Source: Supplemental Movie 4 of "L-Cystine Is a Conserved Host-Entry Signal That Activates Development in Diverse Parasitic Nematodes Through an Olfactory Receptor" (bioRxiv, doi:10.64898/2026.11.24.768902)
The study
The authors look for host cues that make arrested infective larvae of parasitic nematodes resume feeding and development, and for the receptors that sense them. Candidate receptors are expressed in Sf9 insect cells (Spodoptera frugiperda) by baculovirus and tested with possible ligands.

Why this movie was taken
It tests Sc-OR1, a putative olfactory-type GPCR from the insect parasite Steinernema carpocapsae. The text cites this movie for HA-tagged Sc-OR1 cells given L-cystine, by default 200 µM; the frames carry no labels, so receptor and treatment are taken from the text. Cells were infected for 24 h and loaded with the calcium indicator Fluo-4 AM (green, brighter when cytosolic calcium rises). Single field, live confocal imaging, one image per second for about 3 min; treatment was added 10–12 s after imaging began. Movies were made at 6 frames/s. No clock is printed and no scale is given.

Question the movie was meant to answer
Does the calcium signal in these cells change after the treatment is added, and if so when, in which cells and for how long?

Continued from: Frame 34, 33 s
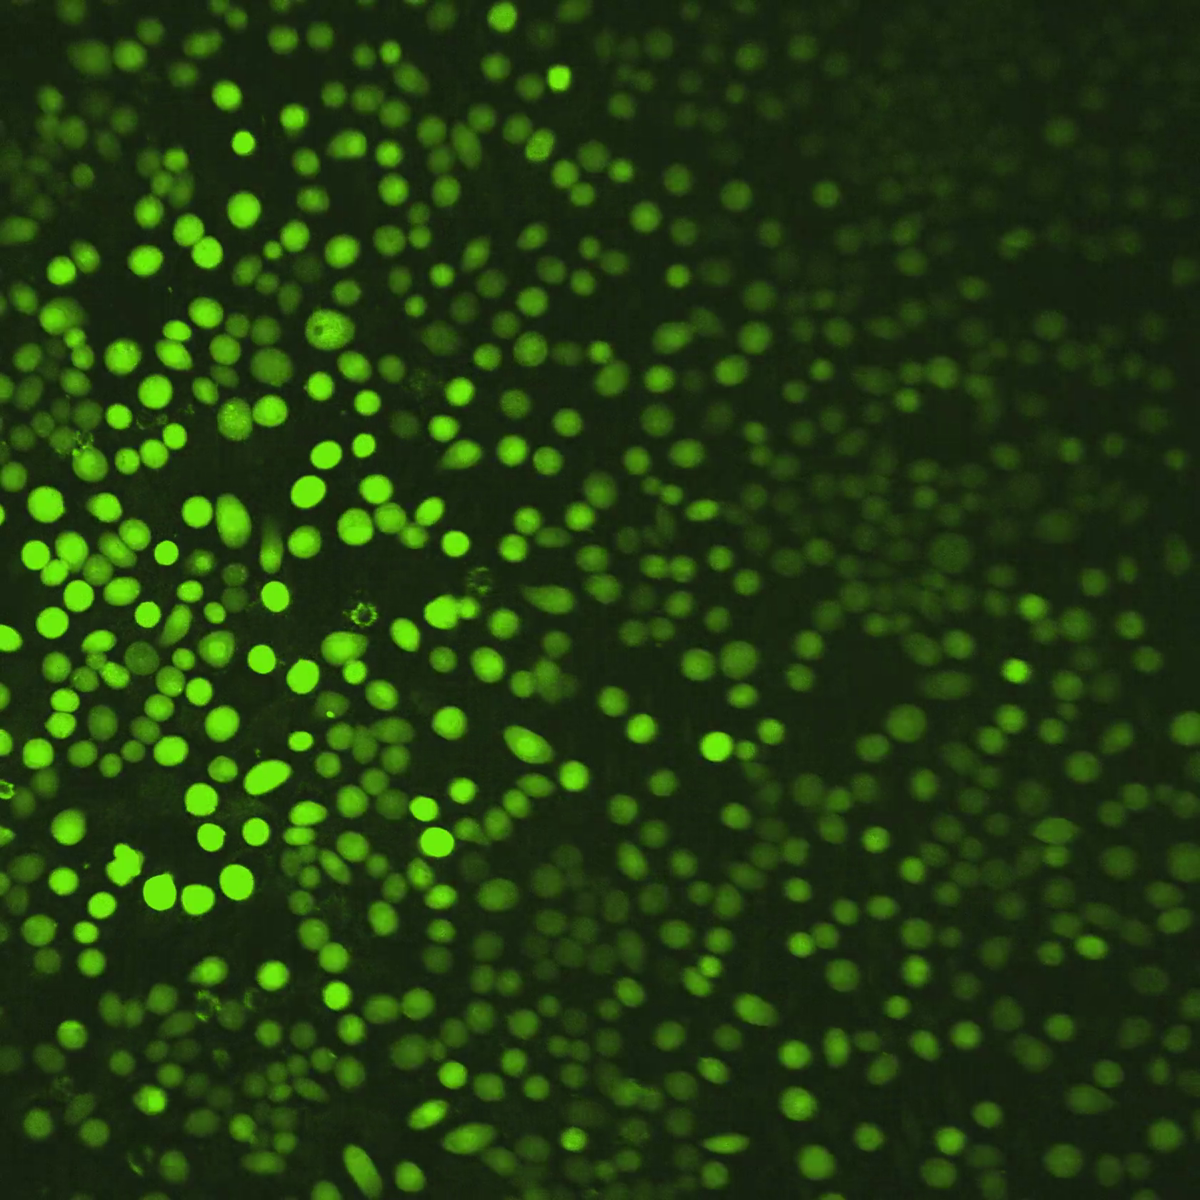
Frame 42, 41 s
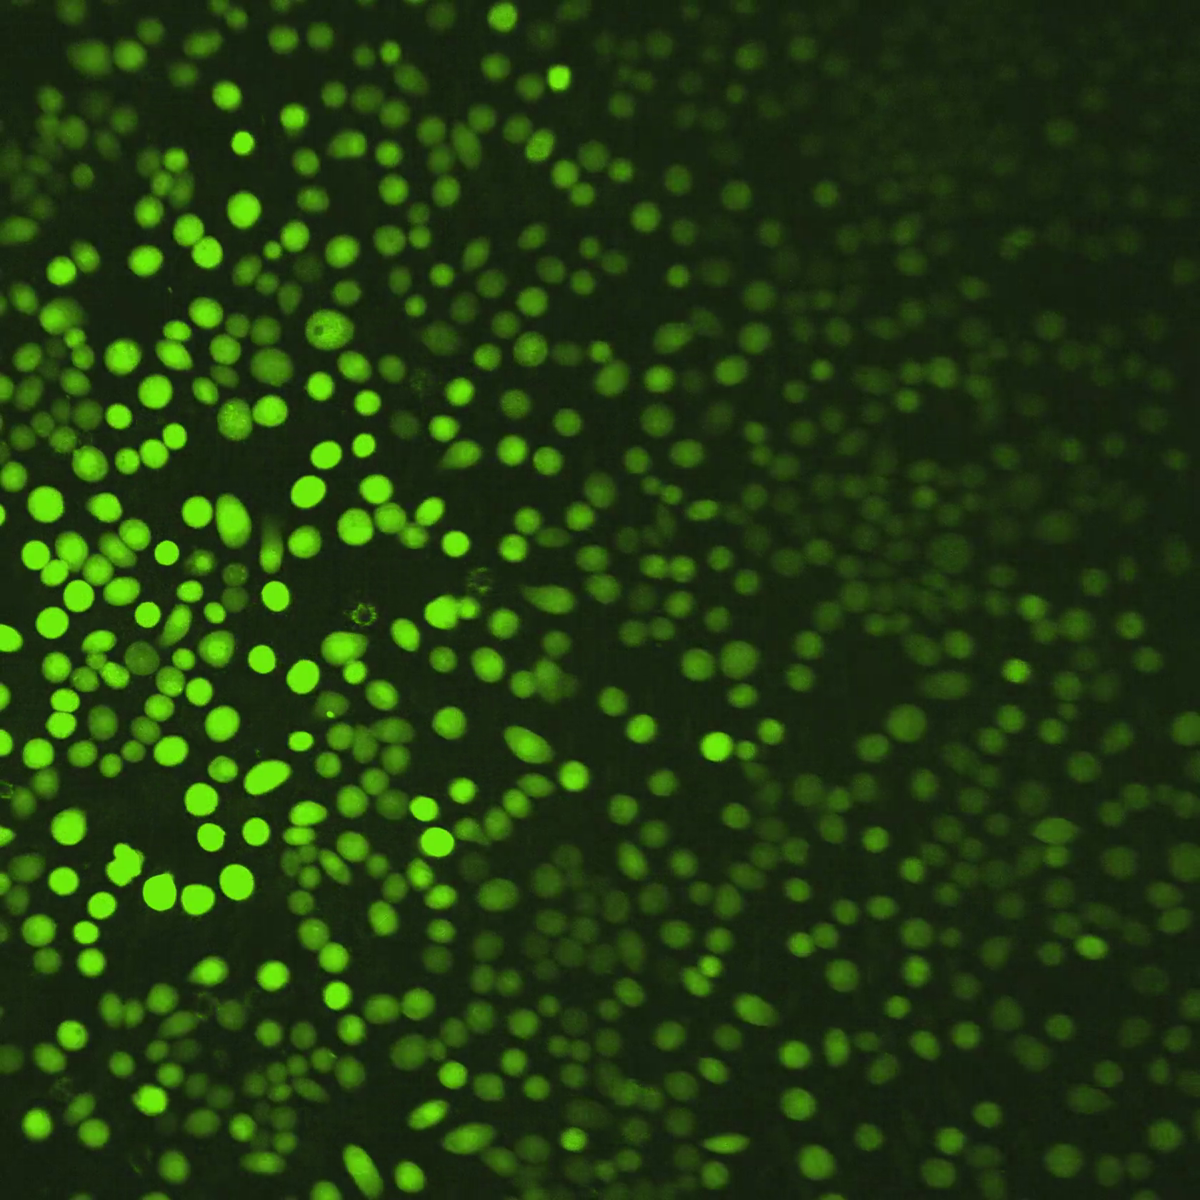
The calcium response is now doing two things at once: cells at the far side have just reached their peak, while the cells that rose first are already recovering. Nearly all responding cells have switched on. The last conspicuous risers, in the corner beyond the late responders, brighten between about 33 and 36 s and then hold, while some dim neighbours barely change. Meanwhile the first responders have lost about a third of their rise, and those at the far edge of the initially dim side nearly half.

The loss follows the order of the rise, and cells imaged just as long on the other side are still at full signal. Uniform bleaching would not do that, so falling cytosolic calcium is the better explanation, probably as pumps return it to the ER or out of the cell and signalling desensitises. Loss of surrounding haze can contribute a little to the dimming.

Remnants near the last risers fade too, keeping solution arrival tied to the response. Neither the rise nor this early recovery separates Sc-OR1 signalling from a flow or solution effect.

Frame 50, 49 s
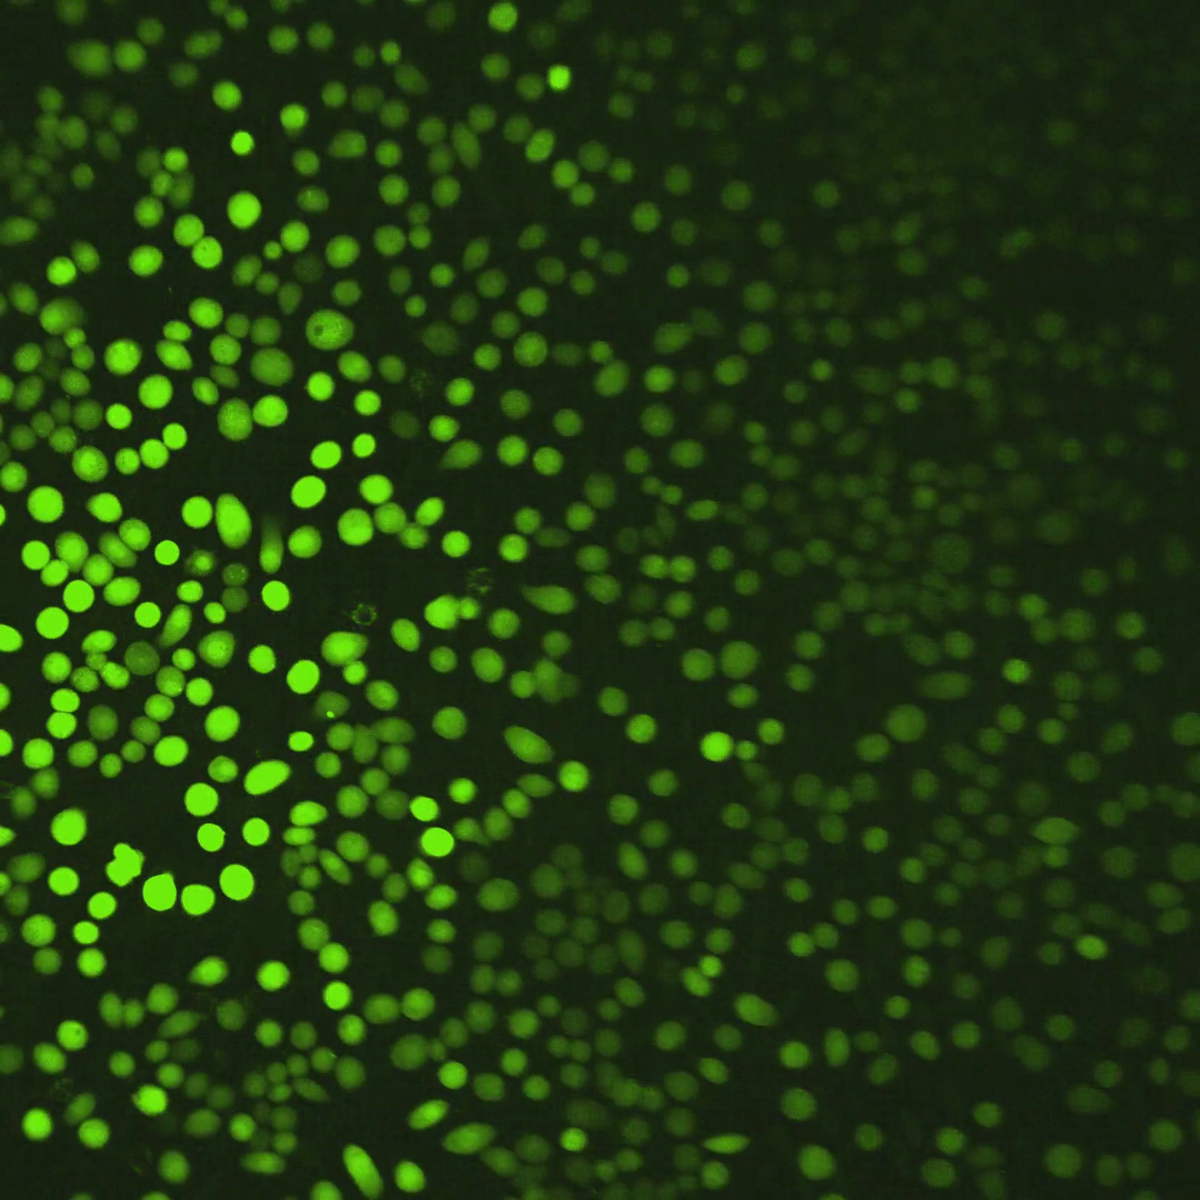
Recovery is spreading across the field behind the calcium front. By 49 s the first cells to respond retain a little under half of their rise, the border zone has begun to dim, and cells at the far side of the initially bright half are still near their peak. About a quarter of responding cells have fallen past half of their rise. No cell oscillates, and no new region joins, although a few cells at the far edge are still climbing slowly.

A rise that decays over tens of seconds in each cell is what a single emptying of the ER, cleared by pumps, produces in many other cells. Continued entry could still be prolonging it in the late responders, where too little time has passed to judge.

A few grainy cells look smoother and a ragged remnant fades further, so optical or dye changes continue alongside the calcium signal. The shape of the response alone cannot assign it to Sc-OR1.

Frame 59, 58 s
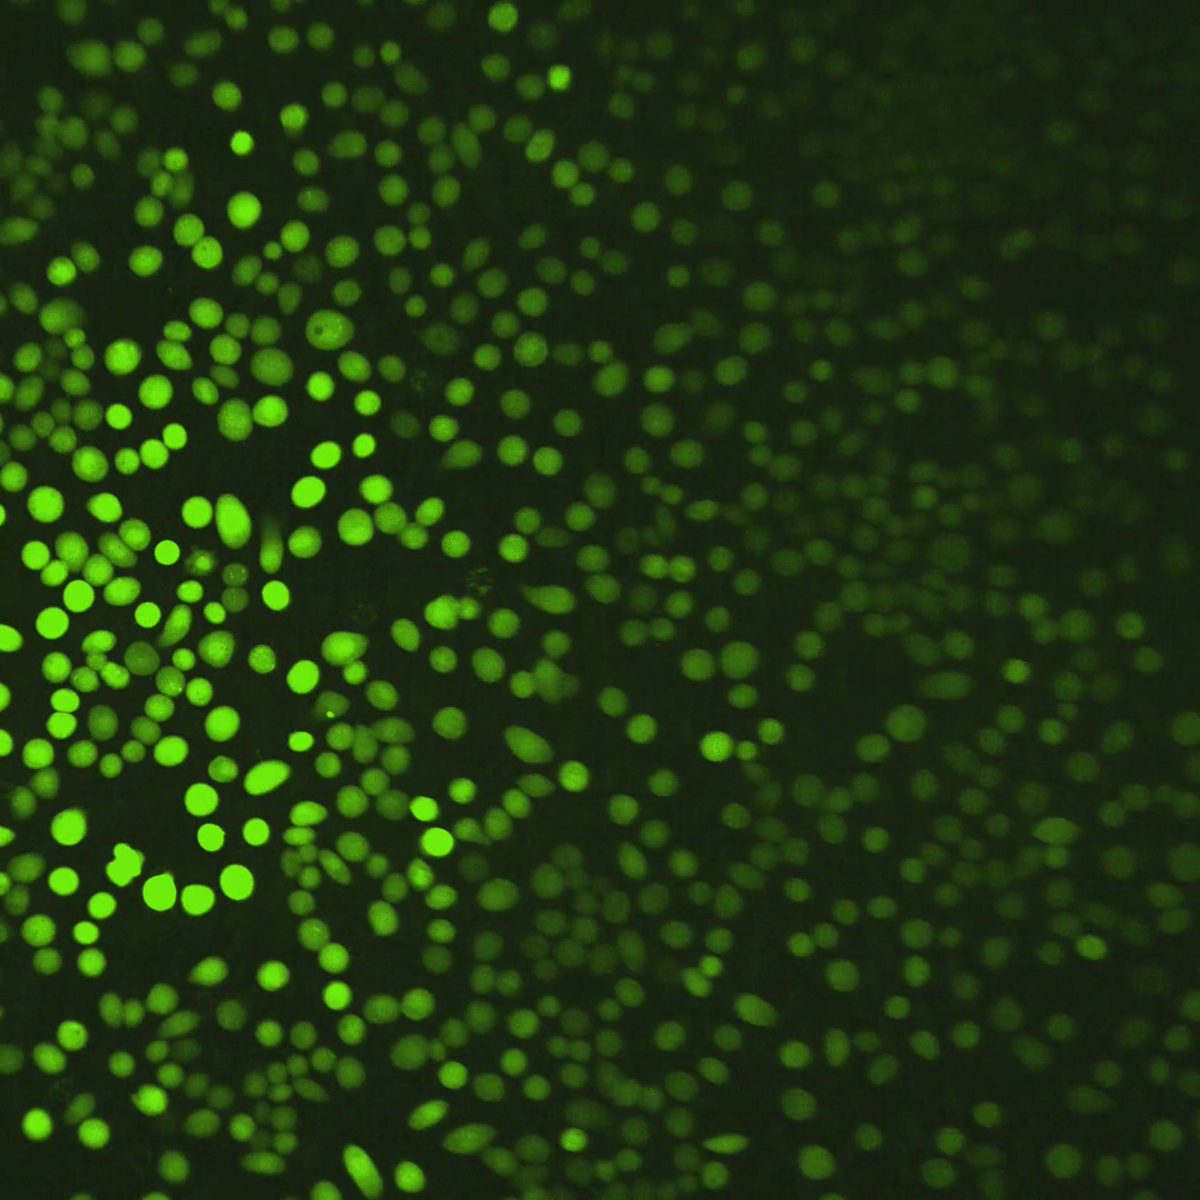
Most cells on the initially dim side are now well into recovery, while those at the far bright edge are only starting to decline. At 58 s the first responders keep about a third of their rise and the late responders about nine-tenths, so each cell's decline seems to be timed from its own rise. About a third of all responding cells have passed the halfway point down. Pumps are therefore outpacing entry and release, first where the response began.

One cell on the initially bright side falls faster than its neighbours, and its smooth signal turns mottled from about 54 s. Its cytosolic calcium may be falling, unmasking dye held in organelles, or its membrane may be leaking dye.

A ragged ring nearby, which has been fading steadily in place since about 25 s, is now almost gone, while adjacent cells stay sharp. A drawn-out loss that began as solution arrived fits gradual washout or dilution of its dye better than a sudden focus change. Sc-OR1's role remains unresolved.

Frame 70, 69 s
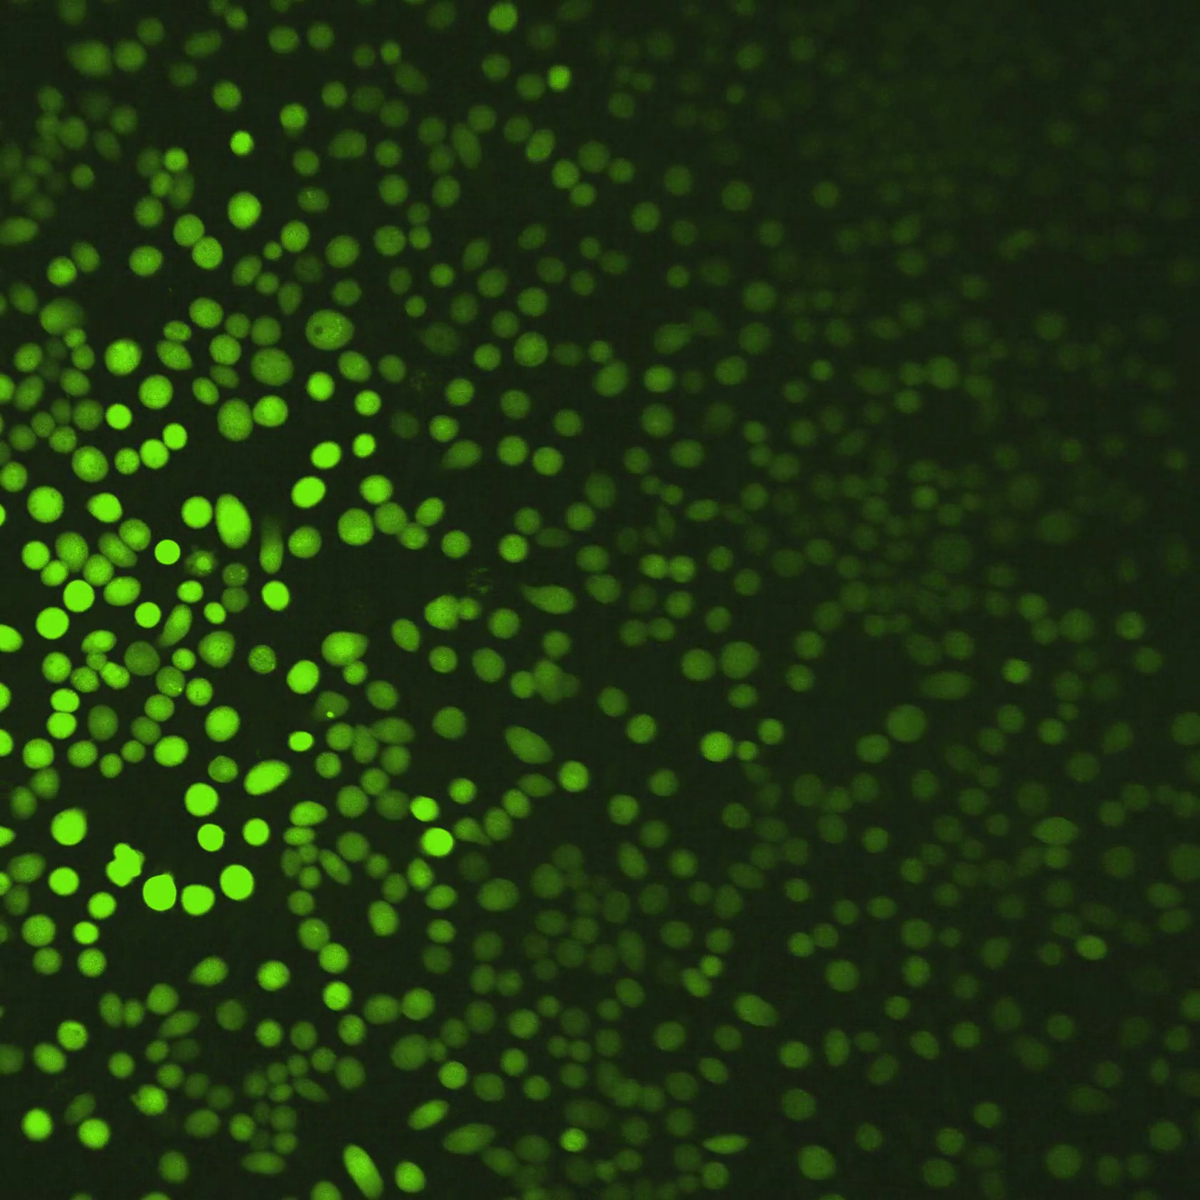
Recovery is now general. By 69 s about half of the responding cells have lost at least half of their rise: first responders keep about a sixth of it, and even the late responders have started down, to about four-fifths. The decline still sweeps across the field in the order of the rise, which supports calcium removal over bleaching as its main cause.

The late cells are not simply repeating the early ones with a delay; they come down more slowly. Longer exposure to the stimulus, more continued calcium entry or slower pumping could each do this. A few cells at the far edge are still near a late, rounded peak, and none oscillates.

The mottled cell on the initially bright side has now fallen below its starting brightness, so it has probably lost dye as well as calcium, and another near that side's edge is turning mottled. Most cells keep their outlines, without obvious swelling or blebbing, so widespread lysis is not evident. Two ragged remnants fade further, consistent with gradual dye loss.

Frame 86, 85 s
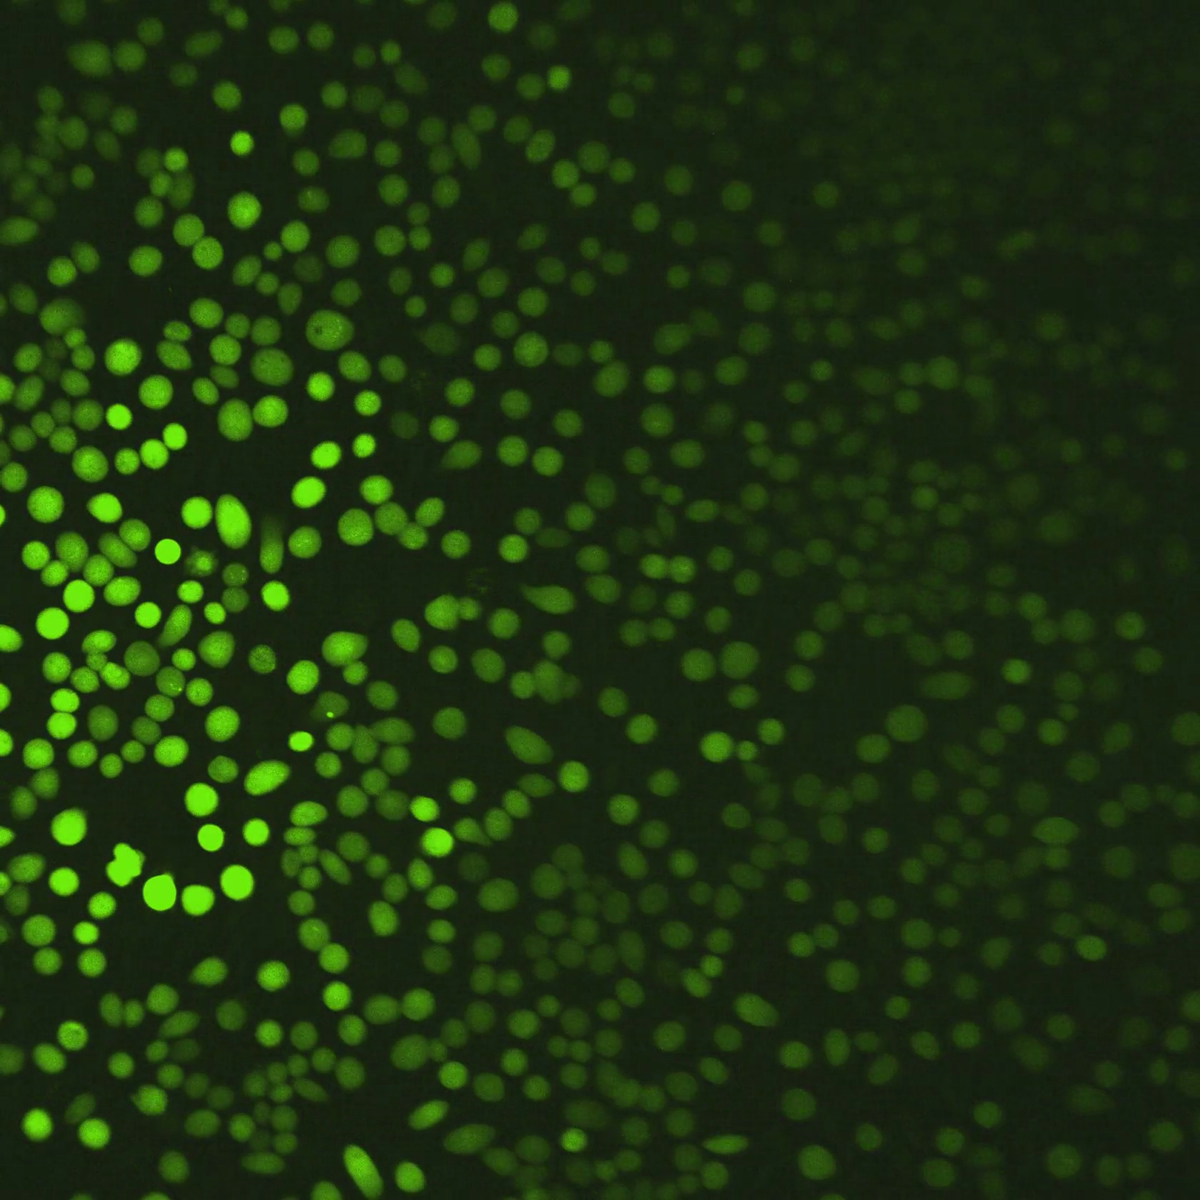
The first cells to respond are nearly back to rest by 85 s, keeping less than a tenth of their rise, about a minute after it began. Late responders still hold almost two-thirds of theirs. About two-thirds of responding cells have now passed halfway down, so pumps have largely restored resting calcium on one side of the field while the other is partway there. Near-saturated dye could make the brightest cells seem slower to recover than they are, though few cells are that bright.

No clear new responses or oscillations appear. A single rise and fall per cell is what one round of store release followed by desensitisation would give, and it would also follow a brief flow or solution stimulus.

The mottled cell near the edge of the initially bright side dims, and so does a close neighbour by a similar amount, so its fall is mainly shared recovery; only its texture is unusual. Most cells keep smooth outlines, and widespread lysis remains unlikely.

